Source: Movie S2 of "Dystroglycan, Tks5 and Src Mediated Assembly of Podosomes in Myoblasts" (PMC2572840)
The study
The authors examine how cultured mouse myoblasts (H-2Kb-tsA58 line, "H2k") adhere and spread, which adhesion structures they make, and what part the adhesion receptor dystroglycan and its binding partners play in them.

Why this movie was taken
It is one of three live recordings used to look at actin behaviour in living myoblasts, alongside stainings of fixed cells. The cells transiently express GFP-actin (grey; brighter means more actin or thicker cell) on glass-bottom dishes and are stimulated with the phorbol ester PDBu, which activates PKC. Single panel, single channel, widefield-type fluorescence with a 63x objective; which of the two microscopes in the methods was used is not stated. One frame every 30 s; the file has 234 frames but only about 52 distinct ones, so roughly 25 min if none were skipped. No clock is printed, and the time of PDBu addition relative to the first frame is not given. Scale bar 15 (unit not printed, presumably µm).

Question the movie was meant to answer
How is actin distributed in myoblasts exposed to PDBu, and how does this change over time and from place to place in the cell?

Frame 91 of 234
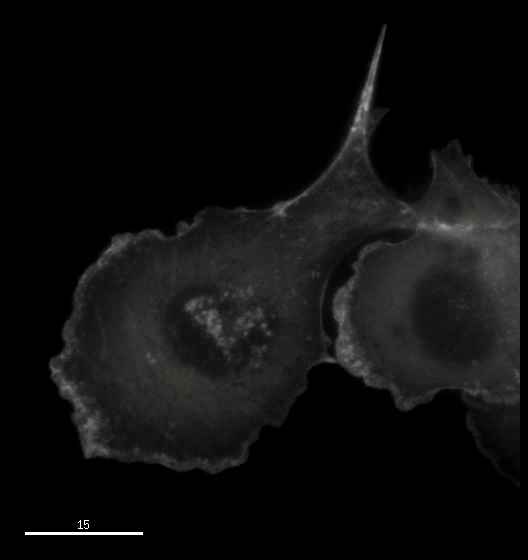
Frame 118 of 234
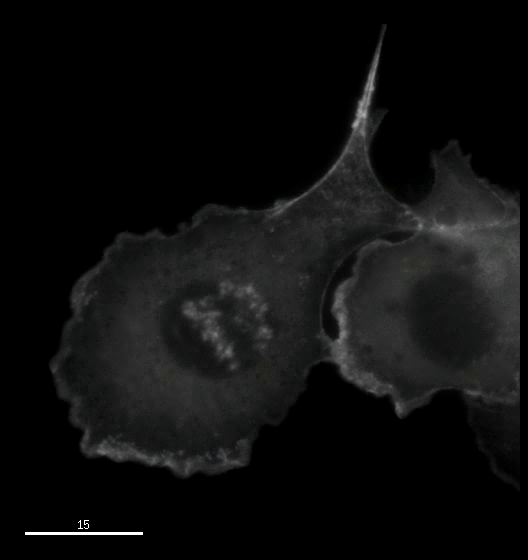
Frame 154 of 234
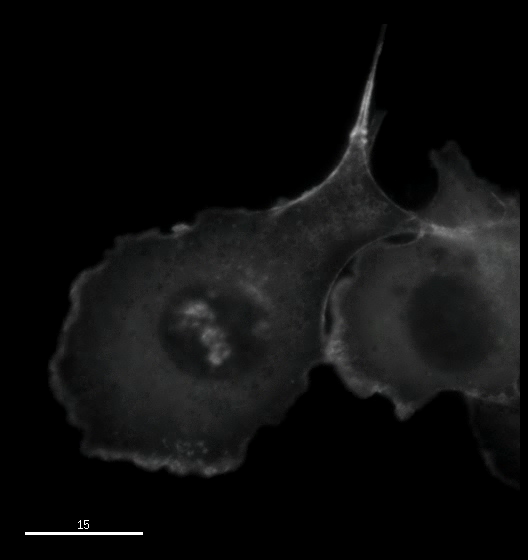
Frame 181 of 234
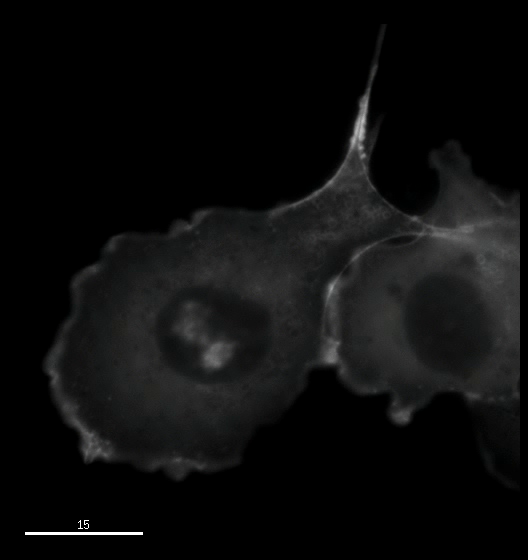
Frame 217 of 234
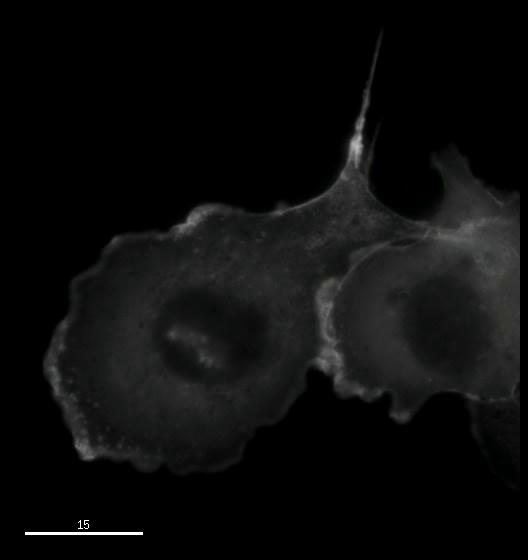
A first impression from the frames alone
The front-facing arm stalls as a nearly straight line across the cell's long axis and outlives the rest of the array. Seen: by frames 79-91 the array's front-facing border is a straight diagonal band that stops well short of the front rim of the nucleus. It hardly advances from 85 to 154 and keeps roughly the same orientation in the last strip at 229, although middle and opposite arc have gone. The line runs roughly perpendicular to the axis from tail to front. Inference: an expanding array would be expected to reach the nuclear rim, so something may pin it, such as a nuclear fold, an adhesion boundary, a tension line set by polarity, or a pre-existing actin structure.

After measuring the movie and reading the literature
Actin band slows beneath nucleus, then moves on
In the one drug-stimulated muscle precursor cell where it was seen, a patch of actin dots over the nuclear area opens into two bands; the front band slows for about three and a half minutes and outlasts the rest, but it then moves forward and fades, so it is not held at one fixed line.

The tests that would show pinning, a nuclear or adhesion marker in 3D and arm angles in many cells, cannot be run here: there is one arm in one cell, and neither of the paper's two other movies shows one (0 of 2, by eye). What can be measured counts against a fixed line.

After phorbol ester this myoblast builds a patch of actin dots over its nuclear area; the authors call such dots transient podosomes beneath the nucleus. Only 26 images in the file are distinct, so it lasts about 13 min rather than 25. The patch fills from frame 37, hollows out and separates into a front and a rear band that move apart.

From frame 82 to 145, about 3.5 min, the front edge moves about 0.1 um relative to the nucleus by one measure, but 0.12-0.23 um/min by another, and 0.33-0.43 um/min across the dish. This is a slowdown, in an interval where the nuclear track had to be interpolated. The band then gains 1.4 um relative to the nucleus and 2.5 um across the dish by frame 226, and its gap to the front nuclear rim shrinks from about 5 to 3.5 um. Sharper images at frames 199-208 show the advance is not blur. From 190 to 226 it is slow again relative to the nucleus. The last band shares almost no area with that of frame 82. It is moderately straight, breaks into two blobs for a while, and swings between 26 and 62 deg before returning near its first angle.

The front does outlive the rest. The middle is nearly gone by frame 145 and the rear falls almost to its starting level by 181, while the front is still strong then and faint at 226. A planted rear band of half strength would have stood out; a remnant below a quarter strength might not.

No earlier ridge was found along the arm, though an unlabelled fold would not show. The near-perpendicular angle has at least a one in five chance with a single arm.

The plain account is an expanding podosome cluster that moves and dies unevenly; birth and death of single dots, ventral position and cause are untested. The source passages and opened figures do not describe the arm. Nearest known are podosome-like rosettes that expand as waves; stalled, long-lived fronts are known in dorsal ruffles. What is left as new is one case: a front arc that slows over the nuclear area and lasts longest.

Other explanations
1) Pinning by a fixed nuclear fold, stress fibre or adhesion boundary, about 8%. The direct test (nuclear envelope or adhesion marker, 3D) cannot be run on these data. For: near-zero advance relative to the nucleus in frames 82-145 by one measure and in 190-226 by the other. Against: between and overall the band moves 1.4 um relative to the nucleus and 2.5 um in the image; averaged first images show no ridge where the arm will form (no test ridge was planted, and an unlabelled fold would not show); the one faint line inside the nuclear outline in frames 1-10 is near the front rim and steeper than the arm; fibres ahead of the nucleus run towards the edge, across the arm. Pinning for only a few minutes is not excluded.
2) Arm set by polarity or tension, about 10%. The needed test, angles in many cells, cannot be run (1 arm). For: near-perpendicular to tail-nucleus axis, body axis and nuclear displacement (141 deg) at start and end. Against: within 18 deg is about a one in five chance for one axis, and higher with three axes to choose from; swings reach about 32 deg off; no arm in 2 other movies.
3) Artefact, about 10%. The slow phase relative to the nucleus rests on an interpolated nuclear track, and in image coordinates it is much weaker. Defocus at 145-190 widens the arm, but the advance survives in the sharper images. Shift of the neighbouring-cell region is under 4.3 px, sideways, against a 20 px late advance. The rear loss is not just contrast, apart from a possible weak remnant.

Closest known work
Nearest: PMC4370635 (passages opened). Ventral podosome-rosette-like structures in breast cancer cells expand outward as waves and disassemble in a few minutes. Same: outward-moving actin array with a life of minutes. Differs: cell type and trigger. Left as new: only that, in one myoblast array, the front arc slows over the nuclear area and outlasts the rear arc.
PMC5481797 (passages opened): circular dorsal ruffles can be pinned at the cell boundary, become stalled fronts and outlive normal ones; rings usually reverse near nucleus or edge. Same: stalled, longer-lived front. Differs: dorsal ruffles, at the cell edge.
PMC5765046 (passages opened): podosome rosettes become concave and divide, linked to polarized myosin-II contractility. Same: asymmetric moving rosette. Differs: Src-transformed fibroblasts, hours, near the periphery.
PMC3206032 (passages opened): adhesive ventral F-actin waves, mean lifespan 7 min; the authors hold them distinct from podosomes.
PMC10202956 and PMC5062568 (abstracts only): wave-like and directional collective podosome dynamics.

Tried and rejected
Two nuclear segmentations failed: threshold with convex hull and a random-sample ellipse fit that printed nothing; replaced by an edge-contrast ellipse with a smooth track fitted through frames 1-82 and 154-226. Dorsal-or-ventral test by sharpness was not decisive: the arm ratio rises with the refocus at frame 199, but the same ratio at the rim hardly changes, while another rim measure does. A pre-existing ridge was sought and not found, without a planted positive control. Not run: tracking of single puncta, and arm measurements in Movies S1 and S3, where no arm was seen. Searches for fronts stopping under a nucleus or nuclear effects on podosomes gave no direct match; titles and abstracts only.

